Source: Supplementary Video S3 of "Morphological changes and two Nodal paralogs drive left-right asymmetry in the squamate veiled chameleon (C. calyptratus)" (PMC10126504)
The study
The authors examine how left-right patterning is set up in embryos of the veiled chameleon (Chamaeleo calyptratus), a reptile, using gene expression, electron microscopy, histology and live imaging.

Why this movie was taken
To follow tissue shape and movement in an untreated embryo, dissected and cultured ex ovo at 30°C, from about stage 10 to 1-2 somites. Grey/white is 5-SiR-Hoechst, a vital DNA dye labelling nuclei. Top panel: ventral view, projected from a confocal z-stack (10 µm spacing), anteroposterior axis vertical; with anterior up, as in the paper's figures, the embryo's left is on the viewer's right. Yellow rectangle: position of the transverse optical section (about 40 µm) in the bottom panel, whose dorsoventral orientation is not labelled. Images every 20 min; clock printed; the last usable frame again reads 0:00:00, so the file may loop or return to the start. Scale bar 150 µm. Drift and intensity were corrected.

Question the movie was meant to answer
How do the shape and position of the two sides of the embryo change over time, and do the sides differ?

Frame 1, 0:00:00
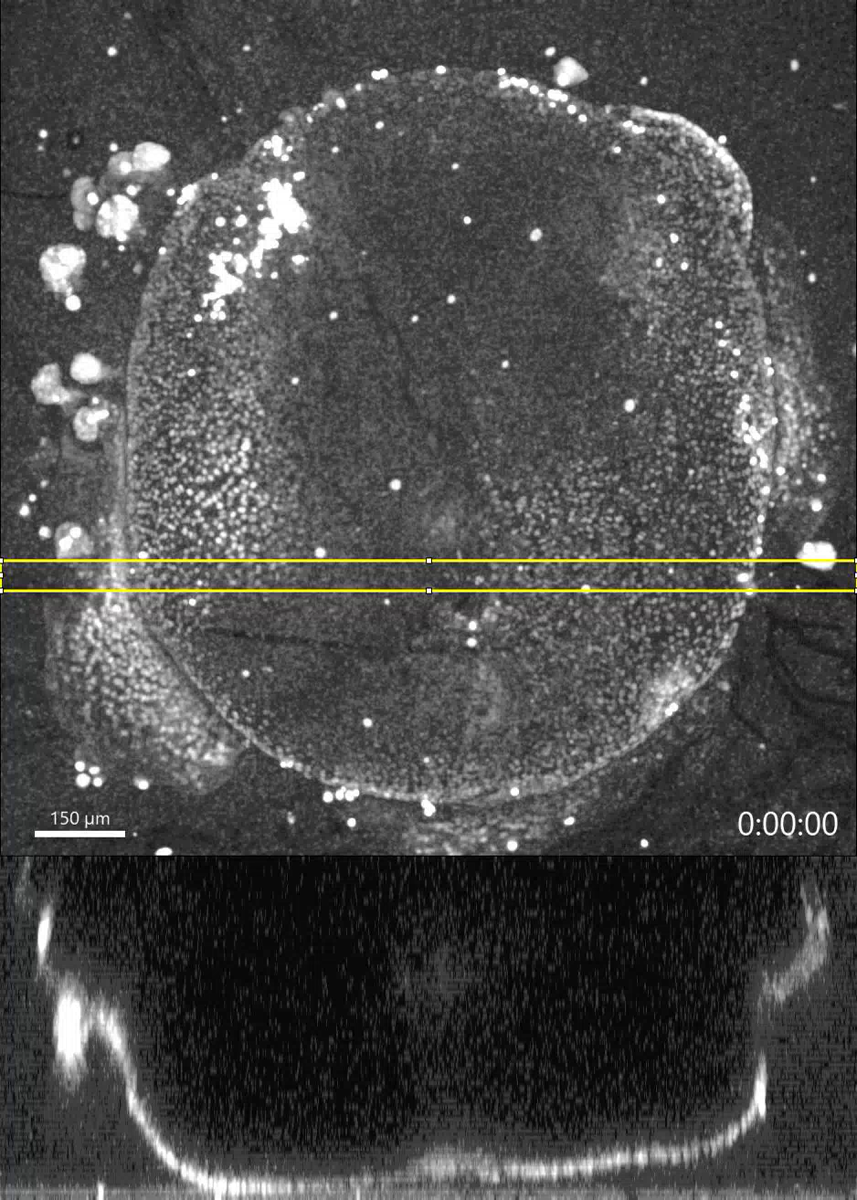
The system is a veiled chameleon embryo around gastrulation, cultured outside the egg and seen from its ventral side. In other reptiles, as studied in a turtle, epiblast cells internalise mainly at the lips of a blastopore that sits beside a thickened blastoporal plate (PMC2442194), forming mesoderm and endoderm beneath the future neural tissue; the notochord and somites then organise the midline. In other vertebrates, a midline organiser biases Nodal signalling toward the left lateral mesoderm. Some use ciliary flow, while in chick, cells move asymmetrically around the node. This movie asks whether the chameleon's two sides also move or change shape differently.

At the start, the embryo is a broad, rounded sheet roughly 1 mm wide, with no visible somites or closed neural tube. Hoechst-labelled nuclei are packed along both flanks and more weakly resolved centrally, which may reflect depth or dye access rather than cell density. In section, the tissue forms a shallow basin: a thin, continuous floor, slightly thicker near the midline, bends steeply at both edges. That thickening, and a faint ring of nuclei farther posterior, may belong to the axial or blastoporal region, but neither is identifiable here.

The floor tilts, lowest on the presumed right, and the margins differ between sides, but mounting or dissection could cause this; one frame cannot establish patterned asymmetry.

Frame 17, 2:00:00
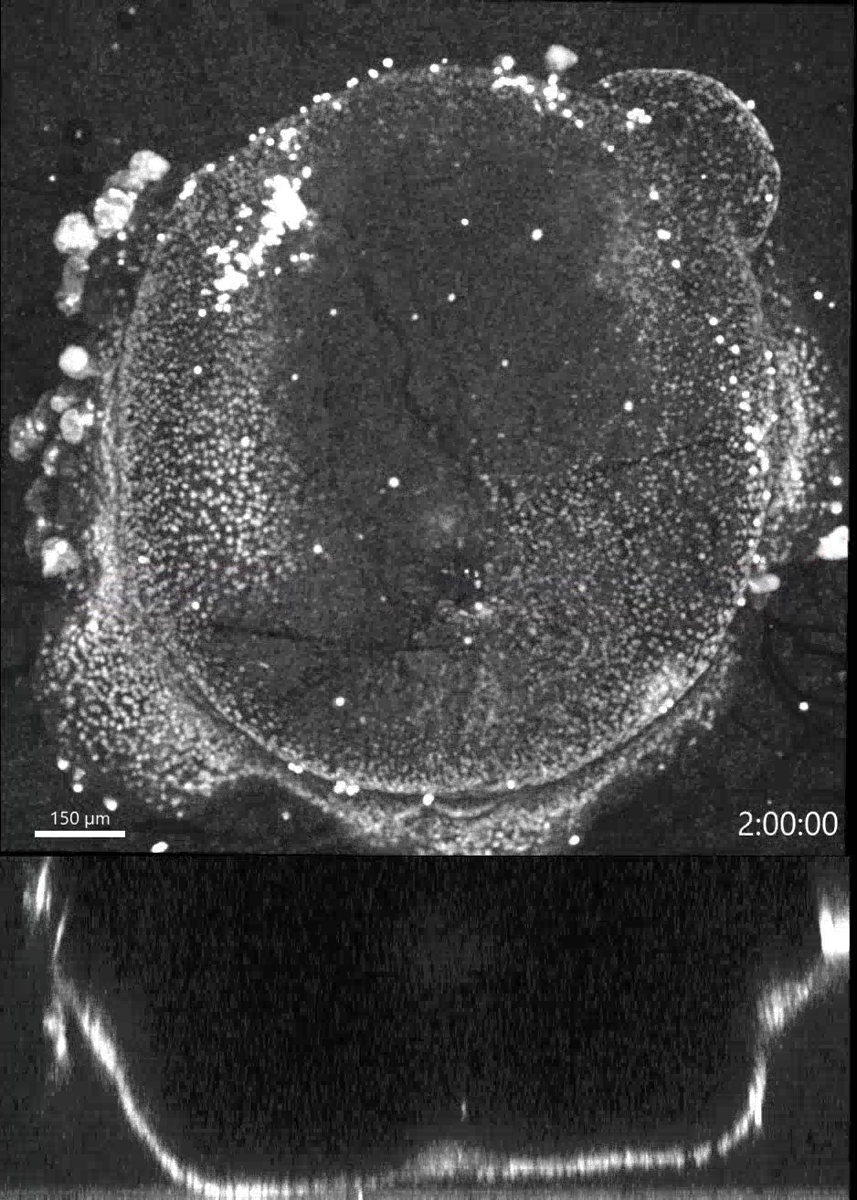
Over these two hours the embryo's margins change shape while its central sheet stays nearly still. The anterior margin on the presumed left side swells steadily from a low shoulder into a rounded lobe with a smooth outline and nuclei scattered across it. Such growth is too fast and local to need much cell division; the epithelium is probably spreading, unrolling after dissection, or ballooning under fluid pressure. The opposite margin, where the section crosses it, loses its hump and becomes a straighter slope, so that wall is unbending too. Behind the embryo, the bordering, probably extraembryonic tissue becomes a clearer crescent.

The midline thickening persists in section and stands out slightly better, near a small dark spot with bright puncta in the surface view. This could be the blastoporal region, but cell ingression is not resolved. Sharper nuclei may partly reflect continued dye uptake.

The two sides now differ more at their edges, but the axial tissue shows no clear sideways movement, so this is not yet evidence of left-right patterning.

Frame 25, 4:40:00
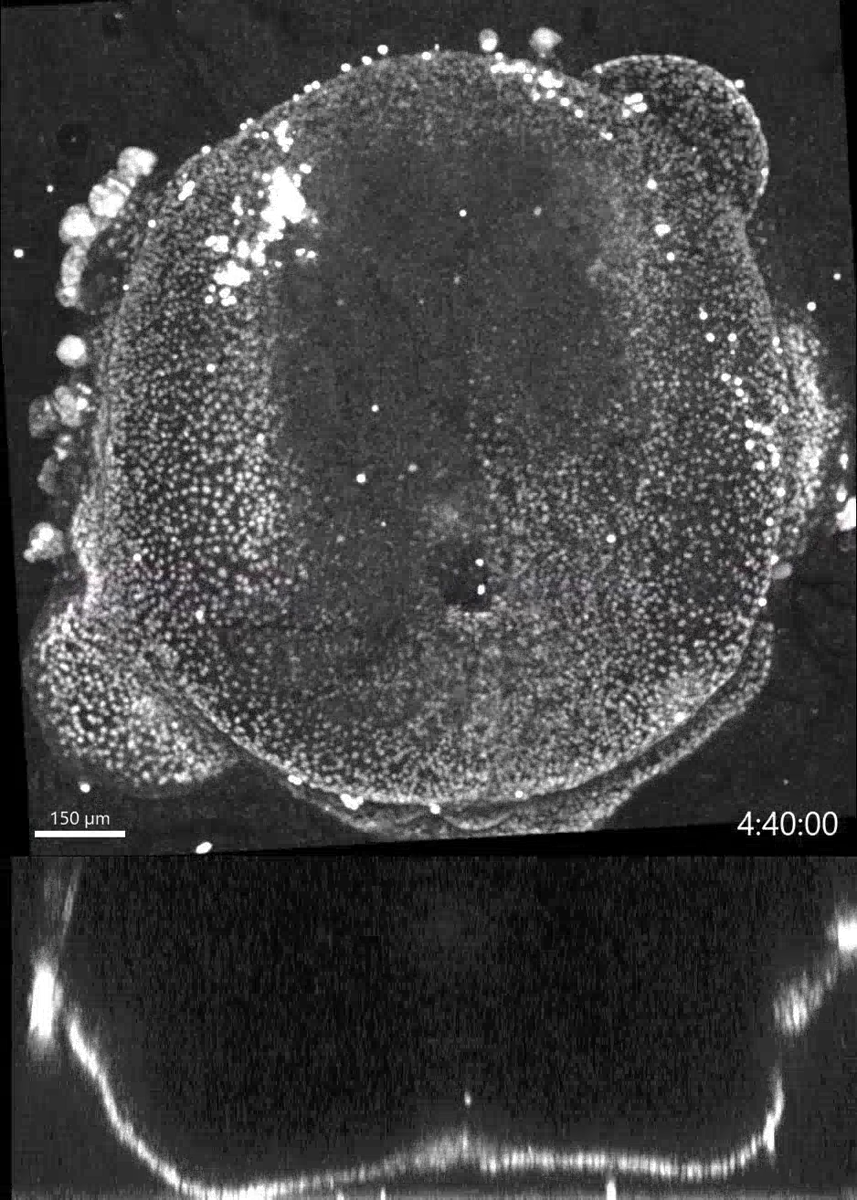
The axial tissue is beginning to move as well as take shape. From about 2:30 nuclei ahead of the dark spot stream toward the head at roughly 9 µm per hour, while those behind it drift backward at about 5, so the axis starts to lengthen around the spot. The midline floor rises into a low ridge with a shallow trough on each side, and the spot widens into a sharp pit, under 100 µm across, with nuclei crowded along its posterior rim. This strengthens the blastoporal interpretation; the pit is probably the ventral mouth of a blastopore canal. In a turtle, cells internalise at the lips of such a canal (PMC2442194), but no ingressing cells can be followed here. Clearing of the tissue or better dye contrast could also sharpen it.

The anterior lobe shrinks at 2:40, swells until 4:20 and shrinks again within the next 20 minutes. Those reversals favour fluid filling and leaking over the spreading I suggested earlier. The torn-looking posterior border retracts steadily, loses its loose cells and becomes a smooth-edged strip, probably by contracting or curling after dissection.

The flanking troughs differ in depth, but the floor was already tilted, and the pit shows no clear sideways shift, so patterned asymmetry remains unproven.

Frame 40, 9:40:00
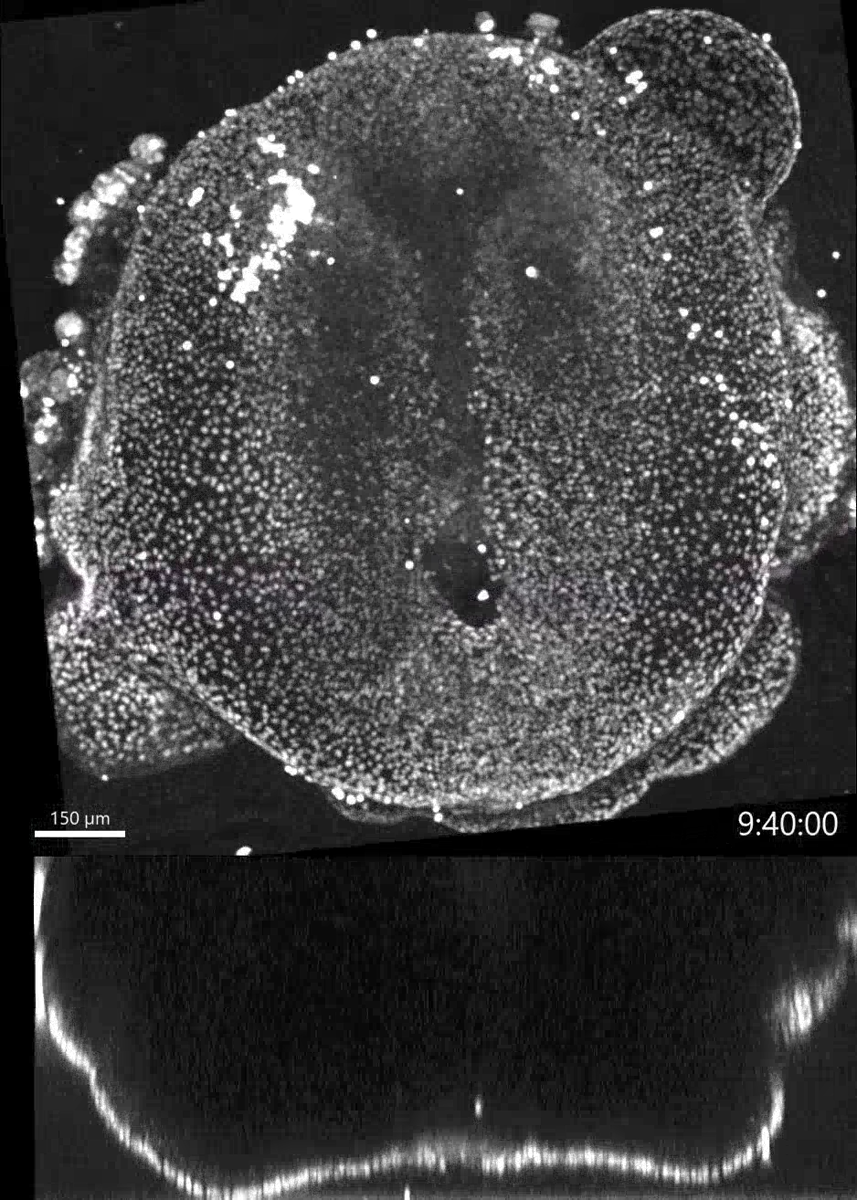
The embryo is now laying out and lengthening its body axis. Nuclei beside and ahead of the pit stream headward at about 10 µm per hour, those behind it move back at about 6, and nuclei on both flanks move inward at about 4-6, as expected of convergent extension. From about 7:20 the midline ahead of the pit separates as a narrow strip with few resolved nuclei, and by 8:40 a band of nuclei borders it on each side, with the strip flaring anteriorly. The strip is probably a notochordal or neural groove between rising paraxial tissue, with the future head at the flare. No somites are visible. Because the presumed-right floor reaches the stack's lower limit in section, some nuclei may appear there by rising into range, but those already visible clearly travel.

The pit widens steadily to roughly 125 by 150 µm, and the midline peak across it flattens, consistent with an opening blastopore canal. Its outline now slants, the posterior end toward the presumed left: a first axial asymmetry, though tilt could produce it.

The anterior lobe balloons by 6:40, collapses by 7:40 and refills, further supporting fluid filling and leaking.

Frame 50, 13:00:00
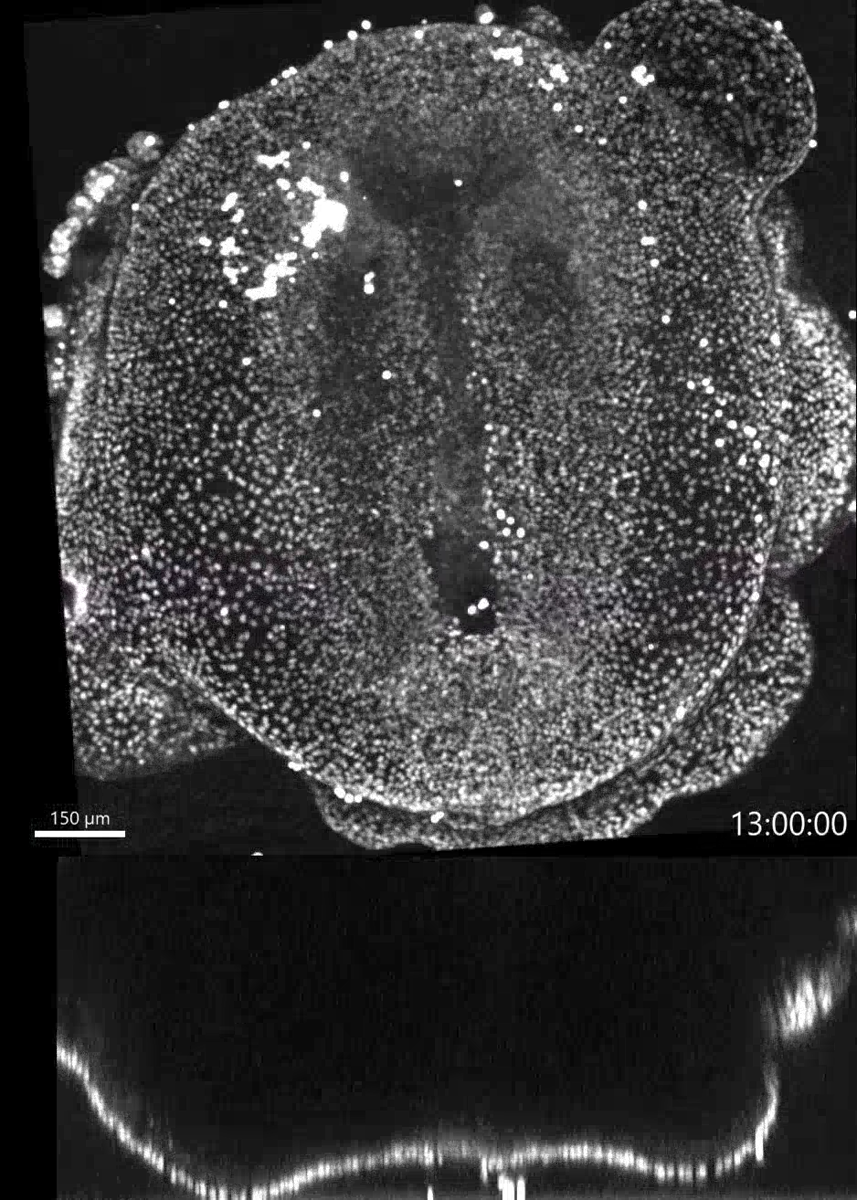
The axis becomes more sharply defined as tissue converges on it. Nuclei on both flanks move toward the midline at about 7 µm per hour, and axial nuclei keep streaming headward at about 10, stretching the trunk by roughly a tenth. The nucleus-poor midline strip ahead of the pit is now more evenly outlined by paired bands of closely packed nuclei, most obviously on the presumed right, where nuclei fill in the posterior part of a formerly dim paraxial zone. The sides therefore look more alike. Paraxial tissue is probably gathering and rising around a midline groove; the floor there still meets the stack's lower limit, so better capture of deep nuclei could contribute. No somite boundaries are visible.

The pit barely enlarges, so its earlier widening has slowed. It grades into the midline strip anteriorly, while its posterior edge straightens into a nucleus-rich lip, as expected if the canal mouth joins the axial groove. Its slant persists without clear growth, which weakens the case for progressive sidedness. Loose bright bodies around the pit, probably shed or dying cells, change position too irregularly to reveal directional flow.

The anterior lobe shrinks by 10:40 and refills by 12:00, another cycle of probable fluid leakage and filling.

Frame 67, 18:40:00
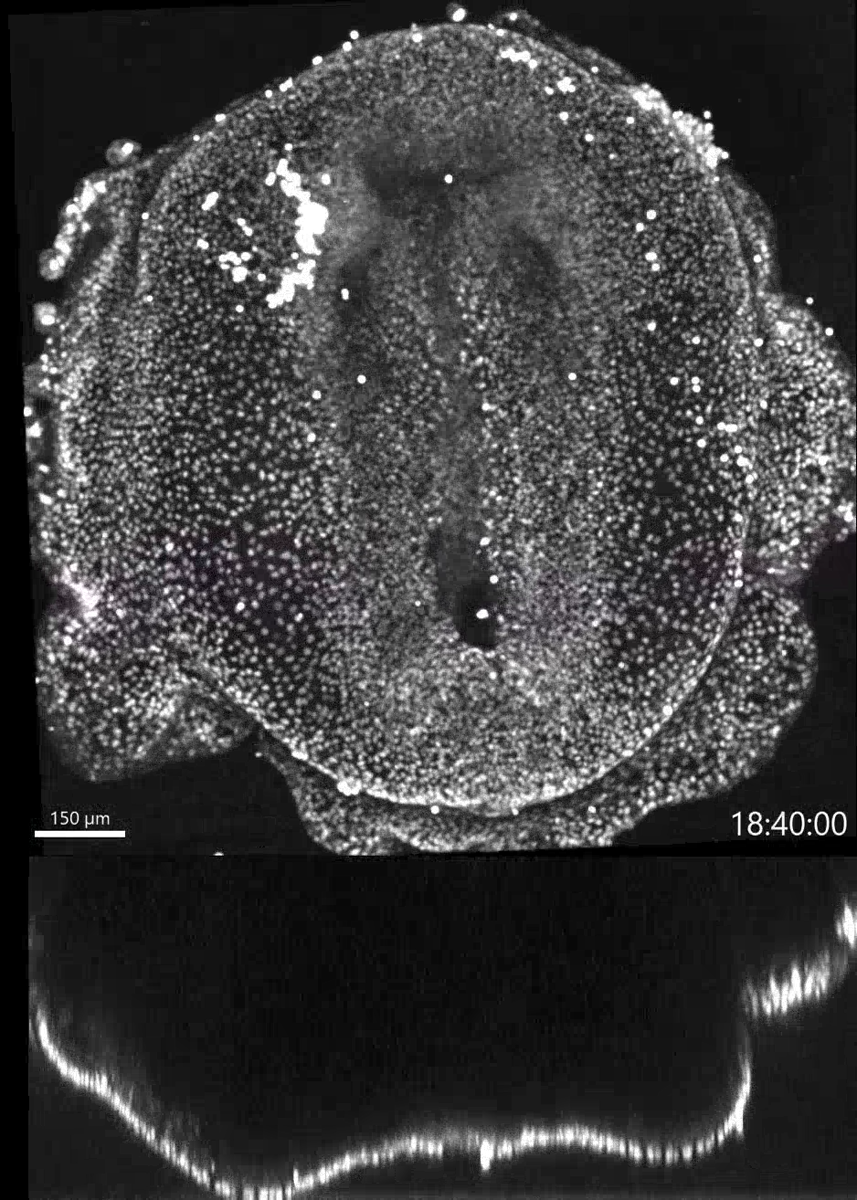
The embryo's axis is narrowing and lengthening together. Nuclei on both flanks move inward at about 5-6 µm per hour, and axial nuclei slide headward at about 6, stretching the trunk by roughly a tenth. The closely packed axial tissue draws in from both sides, and its border with the sparser lateral nuclei straightens, most clearly on the presumed right late in the interval. This is convergent extension, although folding of the sheet could add to the narrowing seen in projection. Nuclei now interrupt the midline strip and crowd its edges; it may be a notochordal plate being covered by neighbouring endoderm, but layers cannot be separated.

The pit reverses its earlier widening: its anterior part fades into grey tissue, leaving a smaller posterior opening, so progressive opening no longer fits. Anteriorly, the dim flare sharpens into a transverse crescent, probably an early head fold. No somite boundaries are clear.

The pit remains off-axis toward the presumed left, but without an accelerating shift. The anterior lobe shrinks, collapses by 16:00 and does not refill, perhaps because its wall ruptured.

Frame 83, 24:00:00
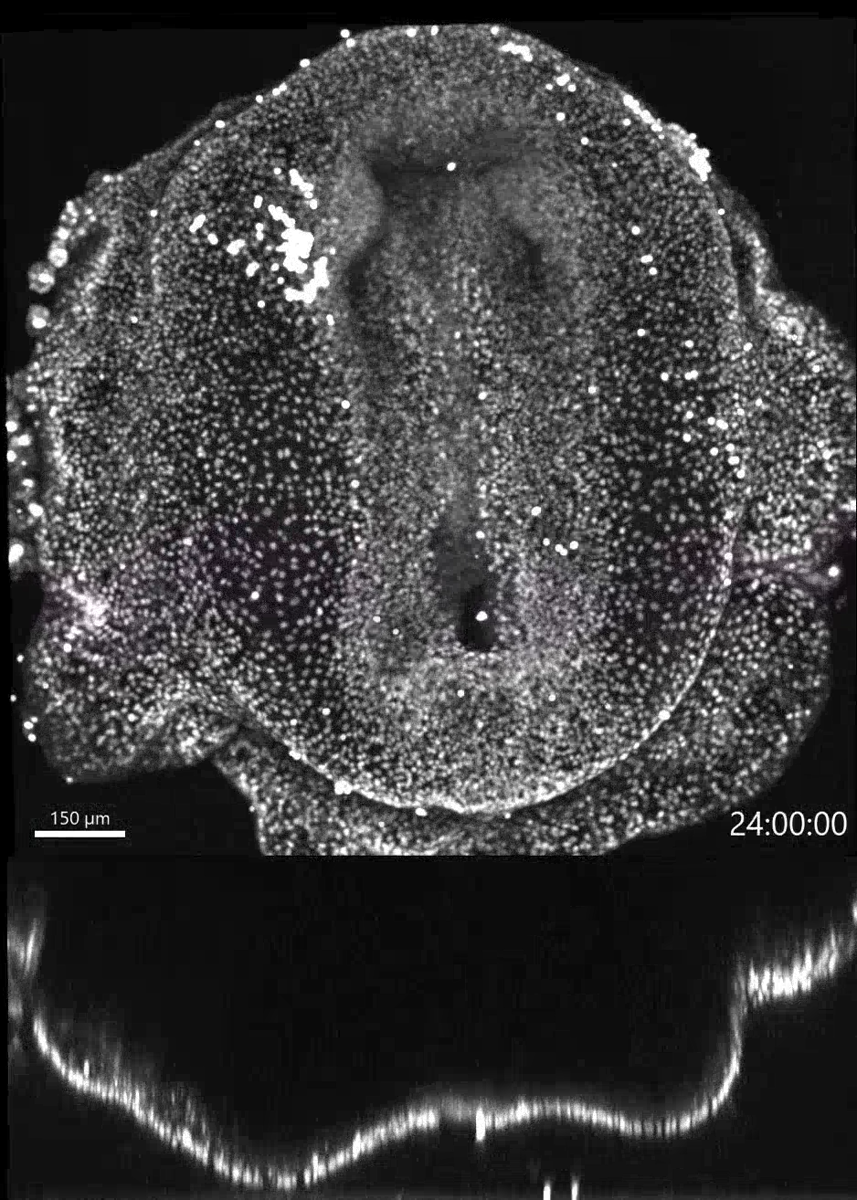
The embryo's axis keeps narrowing and stretching, now with sharper edges. The crowded axial tissue midway along the body shrinks gradually from roughly 500 to 430 µm across and meets the sparser lateral cells along nearly straight borders. Axial nuclei still slide headward at about 4-5 µm per hour, and the trunk between them and the pit lengthens by about 5%. That supports convergent extension, but narrowing outpaces lengthening, so bending or thickening of axial tissue probably contributes too.

Anteriorly, the recess behind the head crescent deepens and a rounded shoulder stands out on the presumed right, consistent with continued head folding. Nuclei cover more of the midline strip, leaving a dim remnant mainly just ahead of the pit. This fits notochordal cells packing together or endoderm closing beneath them, but layers remain unresolved, and no somite boundaries are clear.

The presumed-right flank moves inward about twice as fast as the left, at 7 against 4 µm per hour, and its trough, now lifted fully into range, is clearly the deeper one. These are real differences in shape and speed, but the starting tilt and the steeper slope on that side could produce both, and the pit barely shifts, so patterned asymmetry remains unproven.

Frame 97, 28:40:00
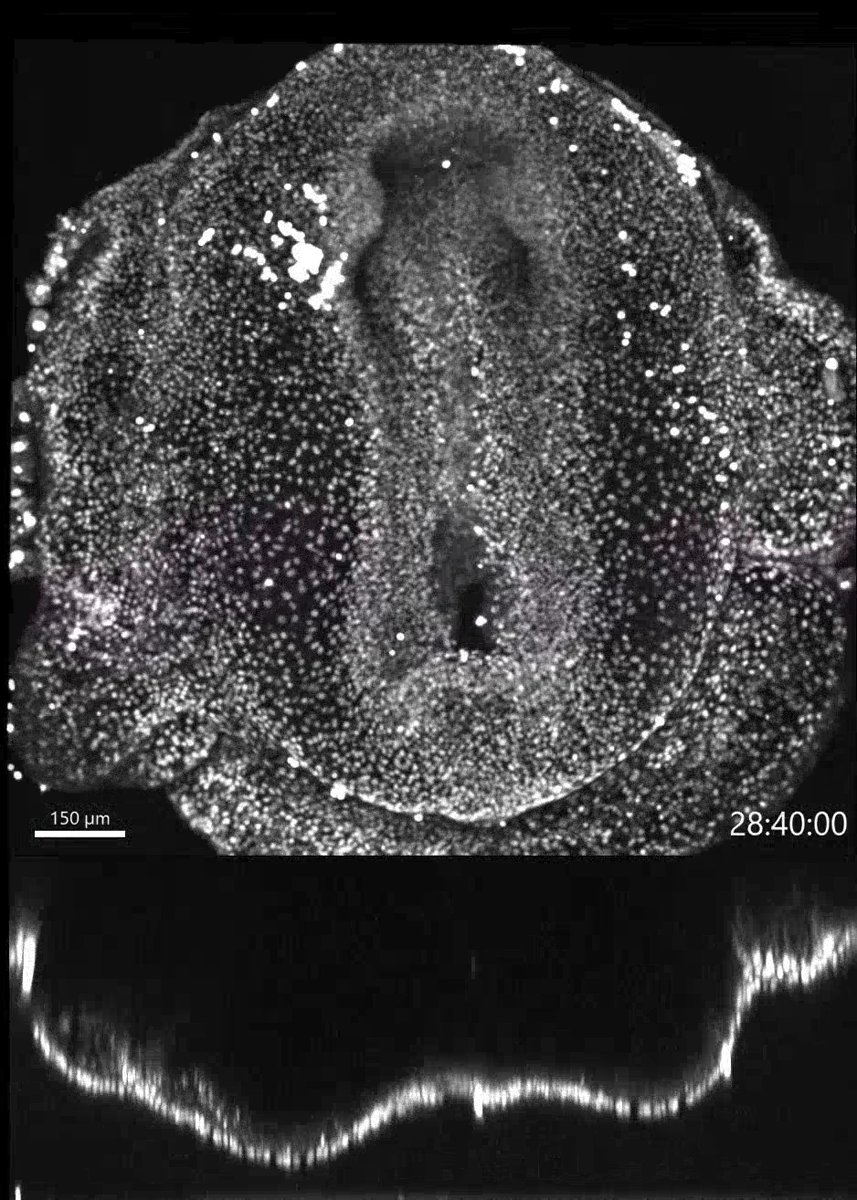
The embryo's axis continues to narrow while its head region deepens. Midway along the body the crowded axial tissue goes from about 430 to 380 µm across, and both borders move inward by similar amounts. Flank nuclei still travel toward the midline at about 5-7 µm per hour, a little faster on the presumed right. Axial nuclei slide headward at only 3-4, so lengthening has slowed more than narrowing. In section the ridge and troughs barely change in relief, so further bending is not evident at that level; cells are probably packing or rearranging as they arrive.

The head crescent broadens anteriorly, and the recess on the presumed left gradually becomes a distinct rounded hollow, resembling its partner. The head therefore looks more symmetrical, as expected if paired folds are shaping the future foregut pocket. Behind the stable pit, nuclei gather into an arched lip, probably thickening posterior tissue. No somite boundaries are clear.

On the presumed-right slope, more nuclei separate from the floor in section, perhaps a second layer or overlapping fold. The posterior bordering tissue steadily spreads outward there by roughly 70 µm, probably by epithelial spreading or unfolding. Neither establishes patterned asymmetry.

